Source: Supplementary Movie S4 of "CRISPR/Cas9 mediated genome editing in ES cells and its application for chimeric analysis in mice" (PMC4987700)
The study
The authors edit genes in mouse embryonic stem cells with CRISPR/Cas9, inject clones mutated on both alleles into wild-type (ICR) 8-cell embryos, and study the mutant cells in the resulting chimeric mice. One target is Dnajb13, which encodes a radial spoke protein of the 9 + 2 structure.

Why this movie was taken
It is part of the examination of sperm from chimeric mice made with Dnajb13 knockout (em2/em2) stem cells. Sperm were collected from the cauda epididymis and incubated in TYH medium for 10 min before observation. The stem cell line carries EGFP expressed ubiquitously and in the sperm acrosome, so GFP (shown here as white on black) marks sperm derived from the mutant cells; sperm from the host carry no GFP. Single panel, fluorescence channel only; a DIC view is given as a separate movie (S3). Frame interval and scale are not stated, and no clock or scale bar is seen in the first and last frames.

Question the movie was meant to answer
What is the motility of the GFP-labelled sperm derived from the Dnajb13 knockout cells?

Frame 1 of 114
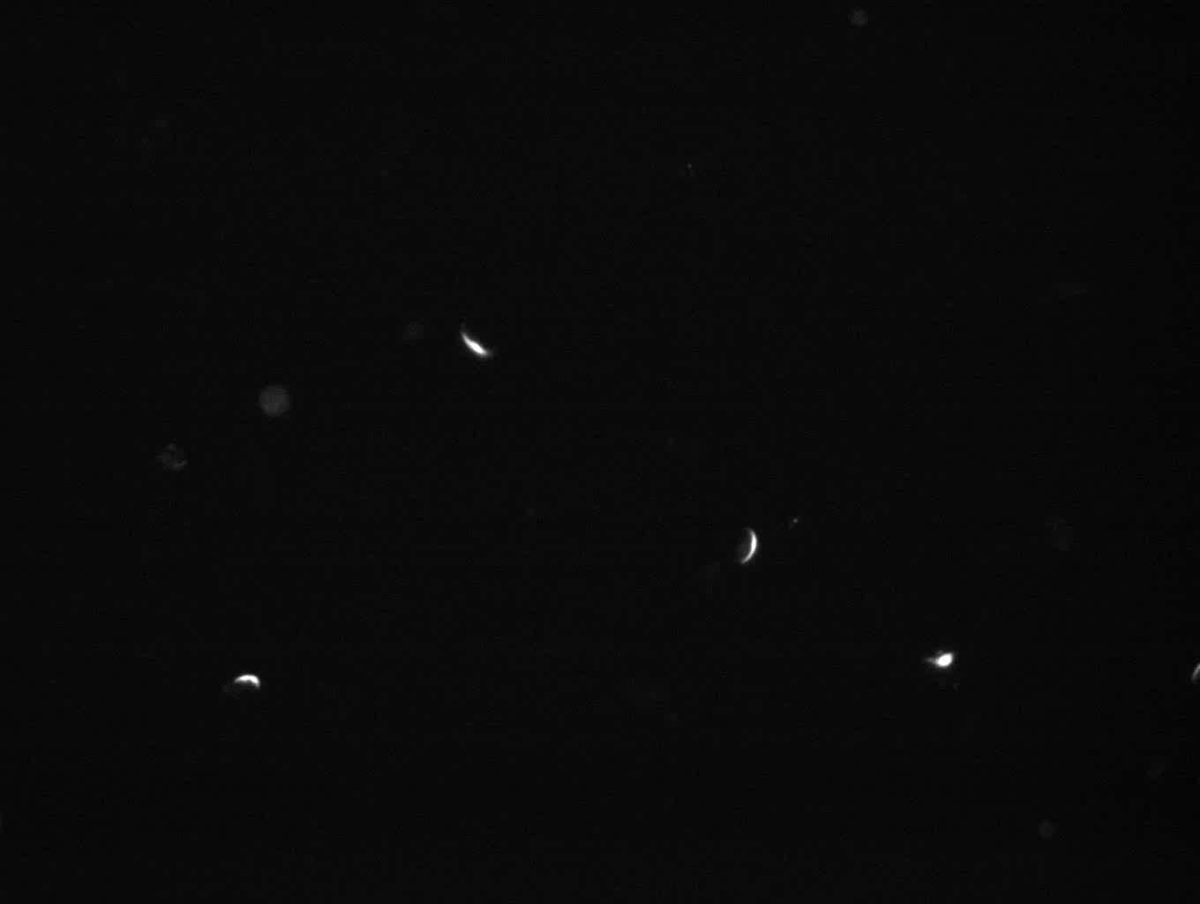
These sperm are built around a flagellum that should propel them forward, and the experiment asks whether it still can without DNAJB13. In a normal mouse sperm, dynein motors slide the nine outer microtubule doublets of the axoneme past one another. Radial spokes link those doublets to the central pair and help control which dyneins are active, so that sliding becomes a regular travelling bend. DNAJB13 is a spoke protein, so its loss would be expected to disturb this control, or the building and stability of the 9 + 2 structure itself. The authors' supplement describes the sperm in this recording as short-tailed, so a poorly built flagellum has to be considered from the start. Because the sperm developed in a chimera, host sperm share the same epididymis and medium but carry no GFP and go unseen here.

Four labelled heads lie well apart, with a fifth cut off at the field's edge. In most, the acrosomal EGFP forms a thin crescent, as expected for an acrosome capping the convex edge of the hooked mouse head. The mutant germ cells have therefore completed enough of spermiogenesis to make an acrosome and reach the cauda. One head looks more compact, probably because it is tilted or seen end-on. The flagella are not visible in this channel, so motility must be read from head movement, and this single frame cannot yet show any.

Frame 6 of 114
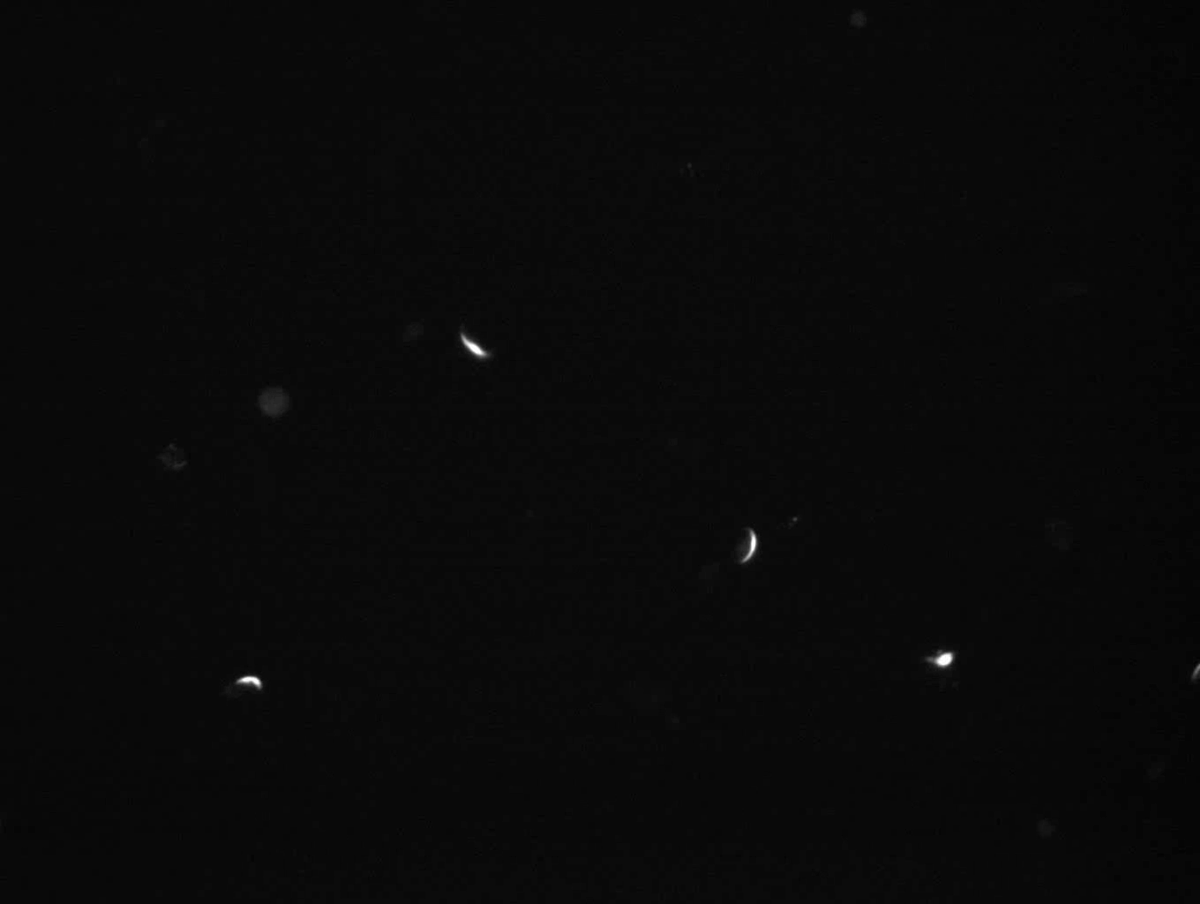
The mutant sperm are not propelling themselves over this interval. Each labelled head keeps its place and the angle of its acrosomal crescent, apart from shifts of about a twentieth of a head length in the uppermost complete sperm and in the lower-left one, too slight to separate from passive drift or a very weak twitch. A normally beating mouse flagellum would usually swing the head from side to side as well as drive it forward, and neither is seen.

This fits a flagellum that cannot turn dynein-driven sliding into travelling bends, whether because defective spokes leave the dyneins uncoordinated or because a short tail holds a badly built axoneme. It does not prove either: the interval is short and of unknown length, the tails are unseen, and heads stuck to the glass or dead cells could look the same. A stuck sperm with a strong beat would probably still rock its head, so adhesion alone is a less likely explanation. The unlabelled sperm that could serve as an internal comparison cannot be judged in this channel.

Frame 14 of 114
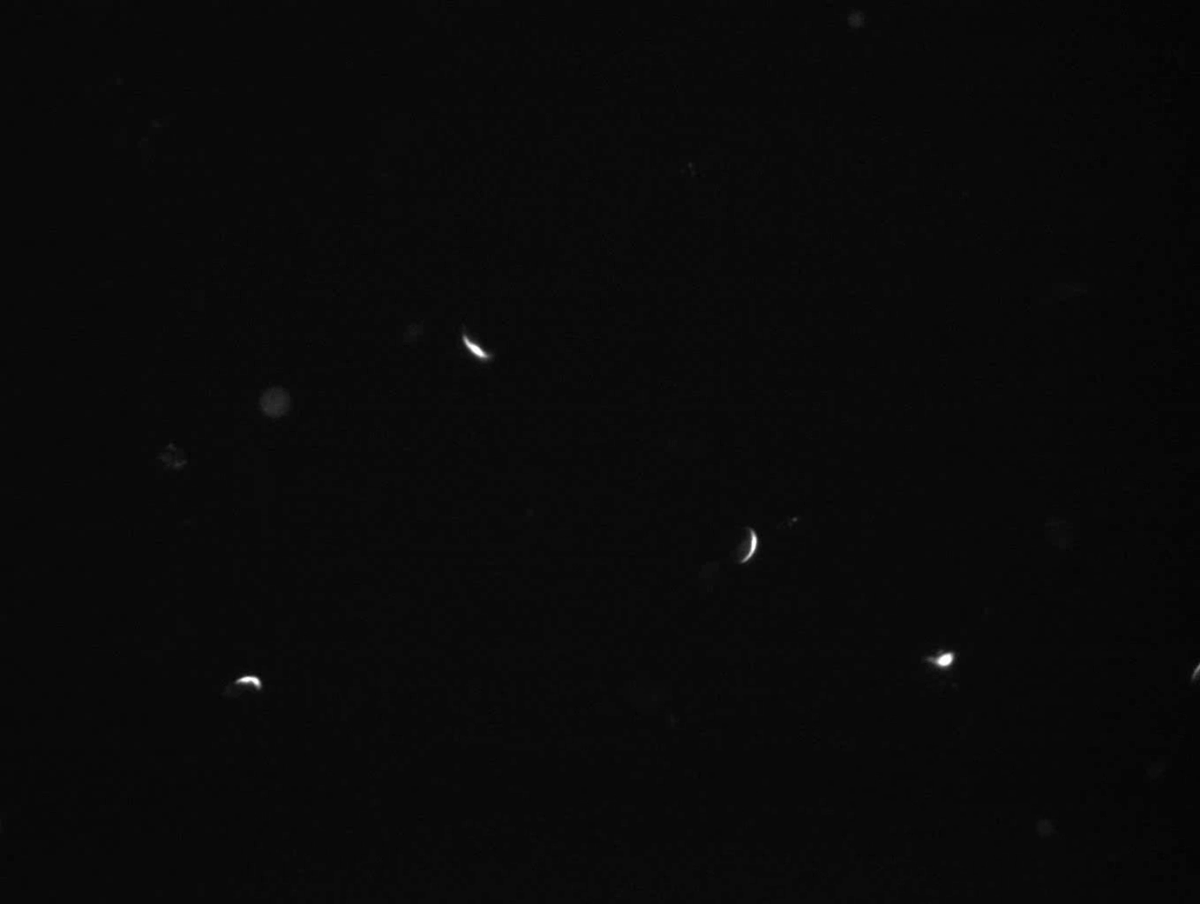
The mutant sperm still generate no detectable propulsion. All the labelled heads hold their places and, to within a few degrees, the angles of their acrosomal crescents. The uppermost complete head moves by only about a thirtieth of its length, and part of that movement takes back its earlier sideways shift. It therefore wanders rather than advances. The movement is no larger than that of the loose round bodies, so passive jostling explains it best, although a very weak twitch, or beats falling between sampled frames, could be missed.

The EGFP stays confined to bright acrosomes, with no visible loss. In other work, acrosomal EGFP disperses when the acrosome reacts or breaks down, so these heads have probably kept their acrosomes. That says nothing about the tails, and it does not prove that the cells are alive or have ATP for dynein. A flagellar defect from missing DNAJB13 remains the favoured explanation.

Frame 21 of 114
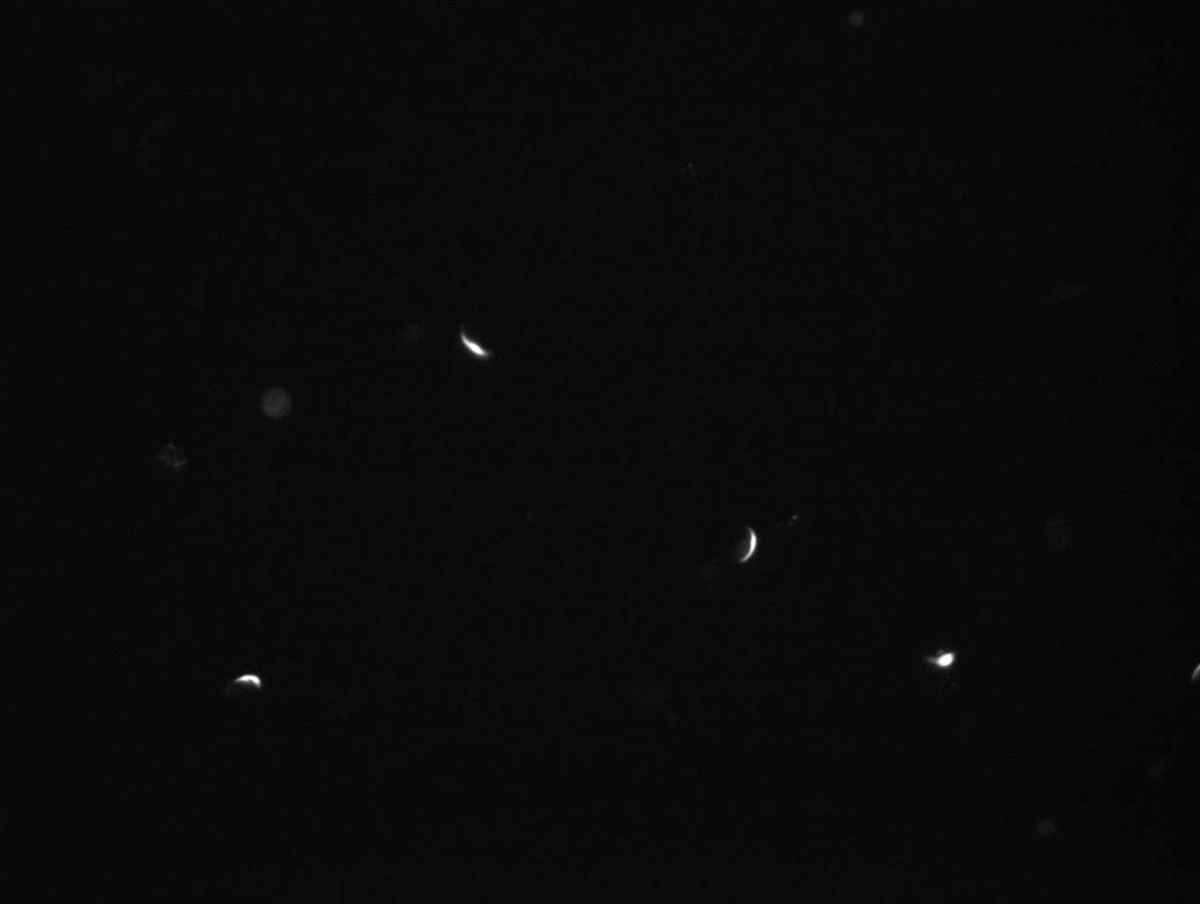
The mutant sperm remain motionless, with no labelled head advancing, rolling or rocking, so the flagella still show no sign of an effective beat. The uppermost complete head shifts by about a thirtieth of its length, largely back the way it had come, while its crescent keeps nearly the same angle. The other labelled heads stay essentially in place, so no flow is carrying all the cells together. The more loosely held heads are probably just jostled by local fluid movement, though a very weak flagellar push is not strictly excluded.

The repeated stillness of several separate sperm makes a shared defect more likely than a chance pause in one cell. It does not tell us whether the missing DNAJB13 leaves the axoneme assembled but unable to coordinate its dyneins, or disrupts its structure or the tail itself.

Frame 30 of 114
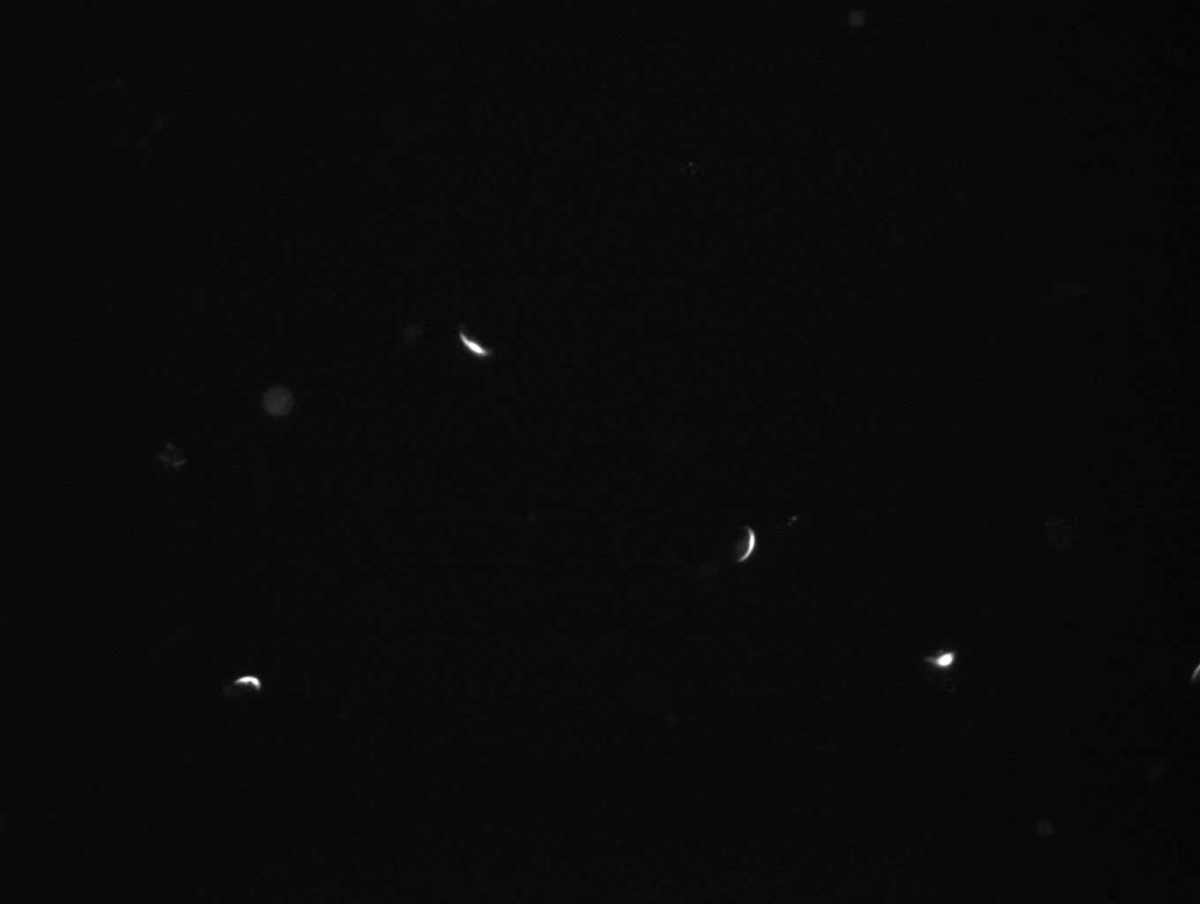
The mutant sperm still show no effective flagellar drive: every labelled head keeps its place and the angle of its acrosomal crescent to within a few degrees. The uppermost complete head, the central head and the lower-left head each shift by only a few hundredths of a head length, while the brightest faint round body, probably a loose cell or a residual body of cytoplasm, drifts slightly farther. Displacements this small, shared with an object that has no tail, are most simply explained by local fluid movement rather than by the sperm's own flagella.

Fluid may be nudging the heads, but none is seen to pivot or rock as a sperm tethered by its head and still beating would be expected to. Viability and tail structure remain untested by this view.

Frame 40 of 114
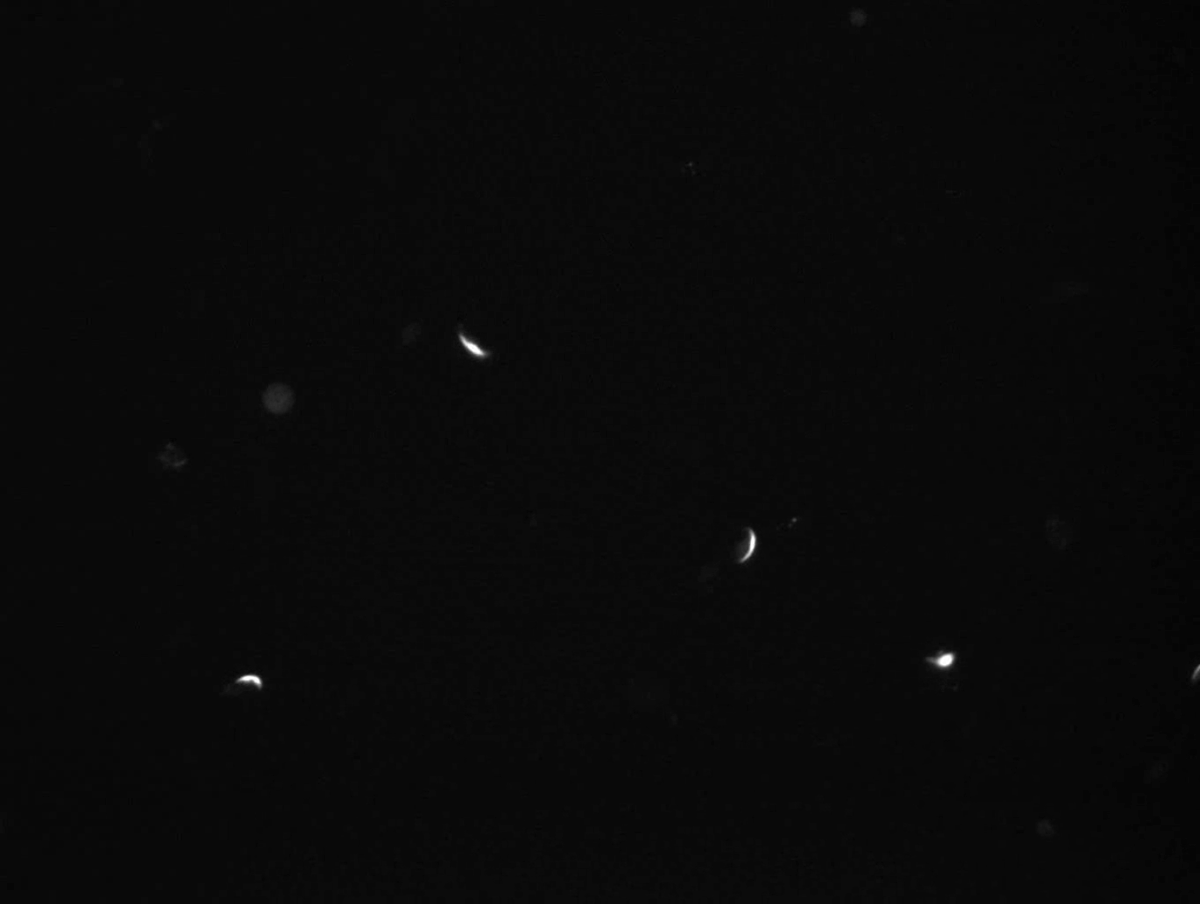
The mutant sperm did not visibly change their behaviour: no labelled head swims, pivots or rocks, and each acrosomal crescent keeps its angle to within about three degrees. The shifts that remain, in the uppermost, central and lower-left heads, are only about two to six hundredths of a head length. The tailless round bodies move as far, so none of this needs flagellar movement.

The longer stillness does weaken one alternative I left open, that beats were being missed between frames. Several separate sperm would all have to return to the same phase of their beat each time they were recorded, which is unlikely for independently beating cells. A sustained failure to produce effective bends is the simpler reading. Whether the dyneins are intact but uncoordinated, the axoneme is misassembled in a short tail, or the cells lack ATP or are dead still cannot be told from the acrosomal signal alone.

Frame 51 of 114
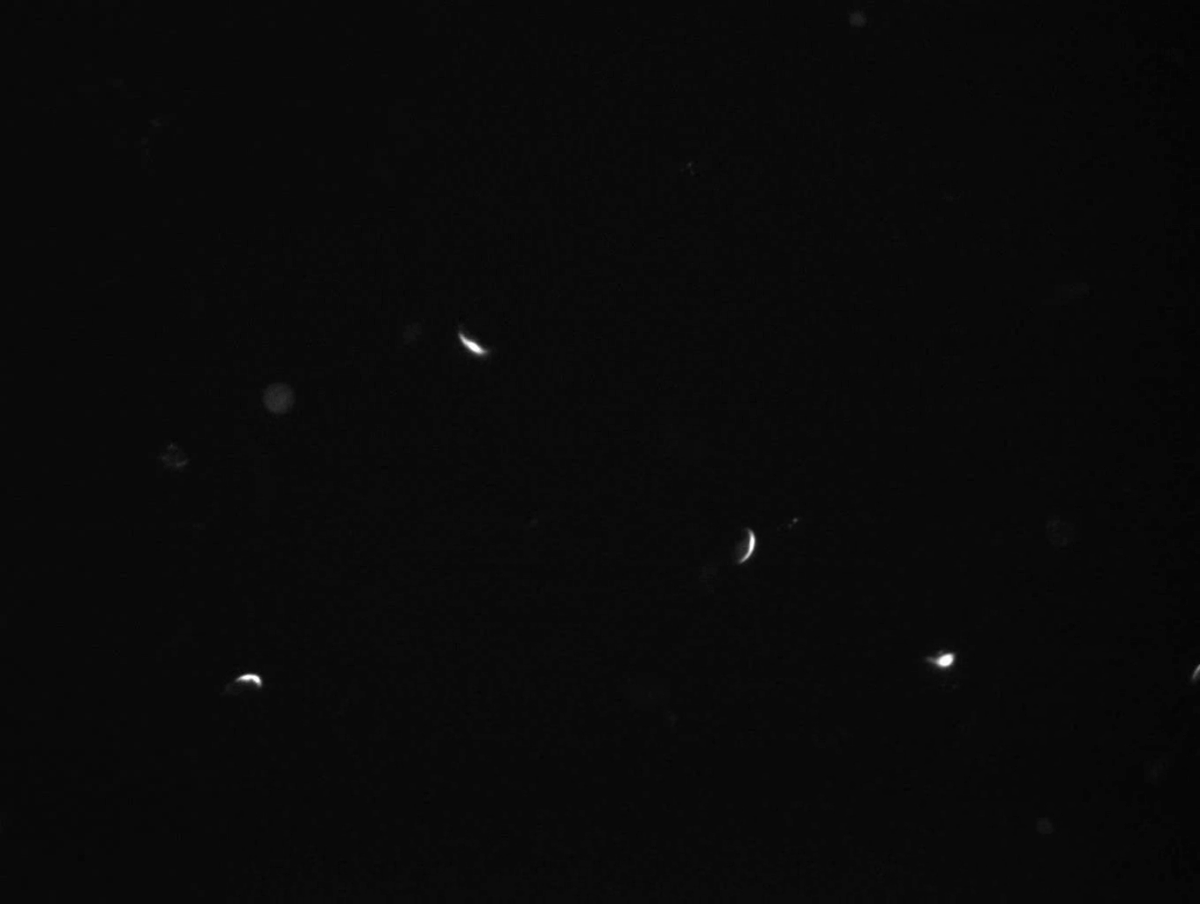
The mutant sperm did not visibly change. No labelled head swims, pivots or rocks, and the uppermost complete head only wavers about its place by a few hundredths of its length. The acrosomal crescents also stay narrow and crisp in each frame. A head swung by a strong beat would probably smear during a fluorescence exposure, which adds modest support for true stillness over missed beats, although the exposure time is unknown.

Paralysis is a plausible result of losing a spoke protein. *Chlamydomonas* mutants without spokes cannot beat under normal conditions, yet high pressure can make them beat, so their motors still work and it is the control that is missing (PMC7005269). The *Chlamydomonas* relative of DNAJB13, RSP16, is also needed for normal flagellar motility (PMC4236558). Mouse sperm lacking DNAJB13 may fail in the same way, but short or misassembled tails would look identical here.

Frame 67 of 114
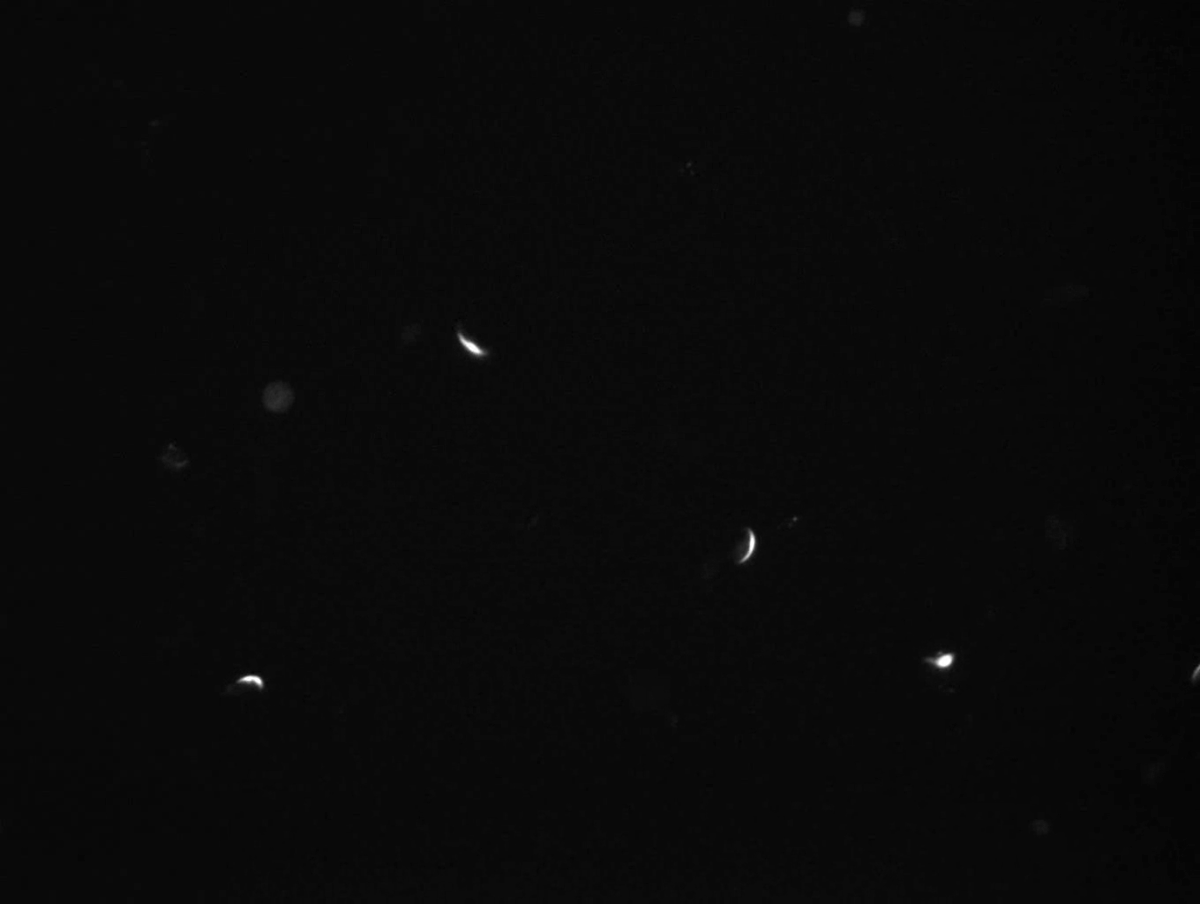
The mutant sperm did not visibly change: none swims, pivots or rocks, and every acrosomal crescent keeps its angle. The uppermost complete head and the lower-left head shift by only a few hundredths of a head length. A small, faint round body near the lower right, probably a loose cell or residual droplet, drifts slightly farther than either, so the heads move no more than passive objects do and need no flagellar push to explain it.

The acrosomes also keep their bright EGFP, so there is still no sign of acrosomal loss accompanying the stillness. The sperm thus remain effectively immotile, consistent with flagella that cannot form propulsive bends without DNAJB13. Their heads or tails may also rest lightly on the glass, which would hold them against weak fluid movement, but this view cannot show such contact.

